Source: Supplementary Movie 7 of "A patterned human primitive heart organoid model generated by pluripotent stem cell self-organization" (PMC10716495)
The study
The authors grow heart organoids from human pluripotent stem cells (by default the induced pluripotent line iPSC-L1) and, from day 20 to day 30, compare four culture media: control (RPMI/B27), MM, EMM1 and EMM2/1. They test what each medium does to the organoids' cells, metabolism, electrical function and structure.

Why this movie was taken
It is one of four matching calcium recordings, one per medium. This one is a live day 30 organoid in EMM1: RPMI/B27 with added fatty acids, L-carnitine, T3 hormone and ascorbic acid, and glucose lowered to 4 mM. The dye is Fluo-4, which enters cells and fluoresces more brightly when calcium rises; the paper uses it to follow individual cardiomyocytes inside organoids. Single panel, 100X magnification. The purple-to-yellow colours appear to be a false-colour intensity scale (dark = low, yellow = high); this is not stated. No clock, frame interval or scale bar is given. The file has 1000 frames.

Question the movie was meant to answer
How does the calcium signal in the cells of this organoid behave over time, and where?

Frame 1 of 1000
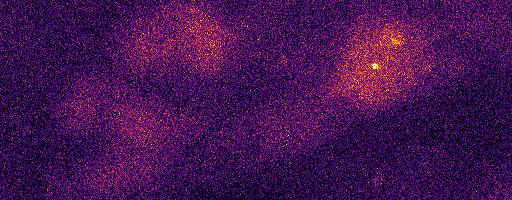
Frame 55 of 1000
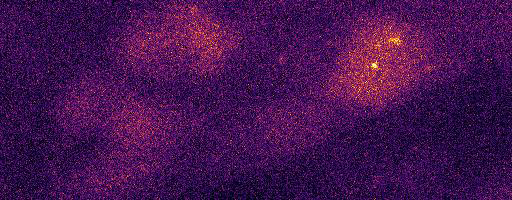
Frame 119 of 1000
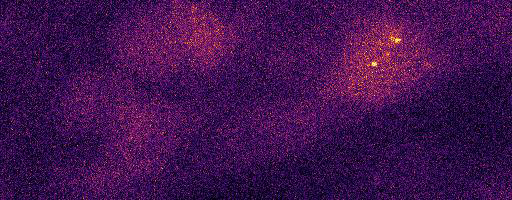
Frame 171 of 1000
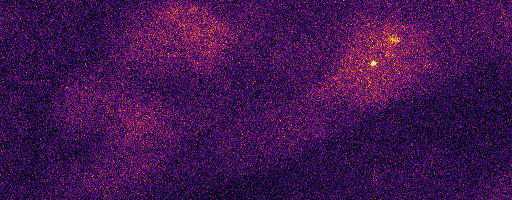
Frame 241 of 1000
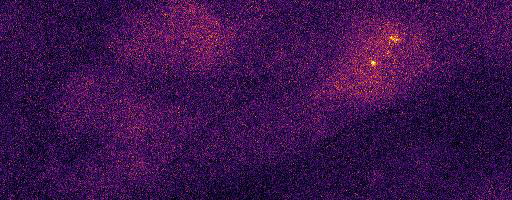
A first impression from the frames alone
Rounded islands hold calcium late in every decay and may be nuclei. At the upstroke and peak (143, 343, 613, 775) the whole outline of each patch is lit. In the tail (1, 55, 58, 115, 305, 477, 525, 571, 628, 685, 742, 999) the signal shrinks to rounded islands, broadly similar in size, at the same places beat after beat. The notes treat the slow brightest cell, its fast-dimming upper end and the fast elongated region as separate puzzles. One guess covers all three: the islands are nuclei, or nucleus plus surrounding cytosol, and the fast parts are thinner cytosol. Nuclear calcium is known to rise and fall more slowly than cytosolic calcium in cardiomyocytes, and nuclear calcium feeds gene regulation. The intense spots are already home at 55, 115 and 477, so contraction-driven depth change cannot be the whole cause. Cell thickness, or SERCA-rich versus SERCA-poor zones, remain alternatives.

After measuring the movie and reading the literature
Probable nuclei lag behind cytoplasm in calcium beats
With each beat of this mini-heart, calcium first lights the outer part of the cells and then lingers in seven round patches that had started out dim, which is how cell nuclei would look if calcium entered and left them late, though no nuclear stain confirms it.

No nuclear stain exists for these movies, so what follows shows where calcium is late, not that the place is a nucleus.

With each beat, calcium floods a heart muscle cell's cytosol and is then pumped away. The first reader saw the last light shrink to rounded islands and guessed nuclei. The islands are real. Contraction shifts the cells by up to about 13 pixels, but by ten kept frames after onset they are nearly home. In that late window, with rigid correction only, the five named islands keep 22-52% of their rise while most comparison areas keep 9-13% (26% in the upper-left patch), in 16 of 16 beats for all nine pairs. Half-decay is 18-37 ms later at the stated frame rate. Some slow islands are dimmer than faster neighbours, so brightness does not explain it.

Slow decay alone could mean thick or pump-poor cytosol. The stronger test is the upstroke. In the earliest frames most of these places are dark holes in bright rings. I had placed those discs after seeing both maps, so I repeated the test blind: discs found automatically in the tails of half the beats, upstroke measured in the others. All seven were found again, and all seven began at 0.67-0.79 of their ring. Each alone is unremarkable, at the 8th-22nd percentile of random points in cells, and the search also picks up edges and background; it is the agreement of seven that counts. One optical-flow measurement goes the other way, in the upper-left island. The brightest cell's island is elongated and was only weakly late in the first test (6 of 10 beats).

Three other media, one organoid each, show the same: 13 of 14 hand-placed discs and 12 of 13 held-out ones. The failures are a Control disc that is not brighter late and an MM disc not dim early; EMM2/1 deficits are small. So this is not special to EMM1.

Nuclei filling and emptying slowly through their pores is the best reading. Slow perinuclear cytosol remains possible. The paper plots one whole-cell trace per cell, and I found no nuclear timing in the text, figures and supplements opened.

The biology is known: nuclear calcium is late and slow in rat and mouse myocytes, and late in human iPSC cardiomyocytes. What is left is the setting, an intact beating organoid, and a caution that whole-cell traces may blend two compartments. I did not test whether that affects the comparison of media. A live nuclear dye with a contraction blocker would settle identity.

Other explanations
1. Slow perinuclear cytosol (SERCA-poor, myofibril-free, mitochondria or Golgi), about 7% alone: could decay slowly and probably contributes; a compact hole at upstroke fits a nucleus better, but only a nuclear stain would separate them.
2. Contraction or focus artefact, about 4%: movement is large at phases 2-5. Islands are compared at phases 8-13 when cells are nearly home, and holes before most displacement. Moving edges do make false late peaks, clearly so in Control, where many automatic peaks lie at cell edges.
3. Separate overlapping cells at other depths, about 3%: possible for the brightest cell.
4. Display compression or dye saturation, about 1%: the slow elongated island is dimmer at rest (49) than its fast neighbour (55), and slow lower-left island 2 (54) dimmer than the faster upper-left left lobe (67). It also cannot make a disc dim early and bright late.
5. Cell thickness alone, below 1%: it cancels in normalised decay and cannot reverse contrast. Note the upper-left left lobe used as a 'fast' comparison is itself the edge of a disc, so it understates the contrast.

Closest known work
Nearest: PMC9448542 (opened): human iPSC cardiomyocytes, Fluo-4; nuclear calcium waves delayed relative to the cytosol. Same cell type and dye; dissociated culture, confocal line scans, not an organoid.
PMC6373492 (opened): rat ventricular myocytes, Fluo-4; nuclear transient delayed and slower to decay. Same two features; isolated, paced cells.
PMC4405540 (opened): neonatal mouse myocytes, Fluo-4 and nuclear-targeted GECO; slower nuclear time to peak and half-decay.
PMC5349585 (opened): nuclear and cytosolic transients measured separately in rat and human iPS cardiomyocytes.
Left as new: only the setting, a spontaneously beating intact human heart organoid imaged without a nuclear dye. One search returned no such report; that is weak evidence of absence.

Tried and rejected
Hand-placed discs were chosen after seeing both maps, so the upstroke test was repeated with automatic peaks and held-out beats. Its whole-set significance (random medians as low in 0.16% of draws or fewer in EMM1, Control and MM) is not used as evidence, because the kept peaks include edge and background ones; the EMM2/1 summary line was cut off. Optical flow through peak contraction leaves artefacts at phases 1-5; its per-region peak phase is not relied on. Pixelwise early-late rank correlation was uninformative (+0.23, -0.17, -0.17, +0.08). Percentiles in a check came out as nan for three movies. Lag was not compared between media.

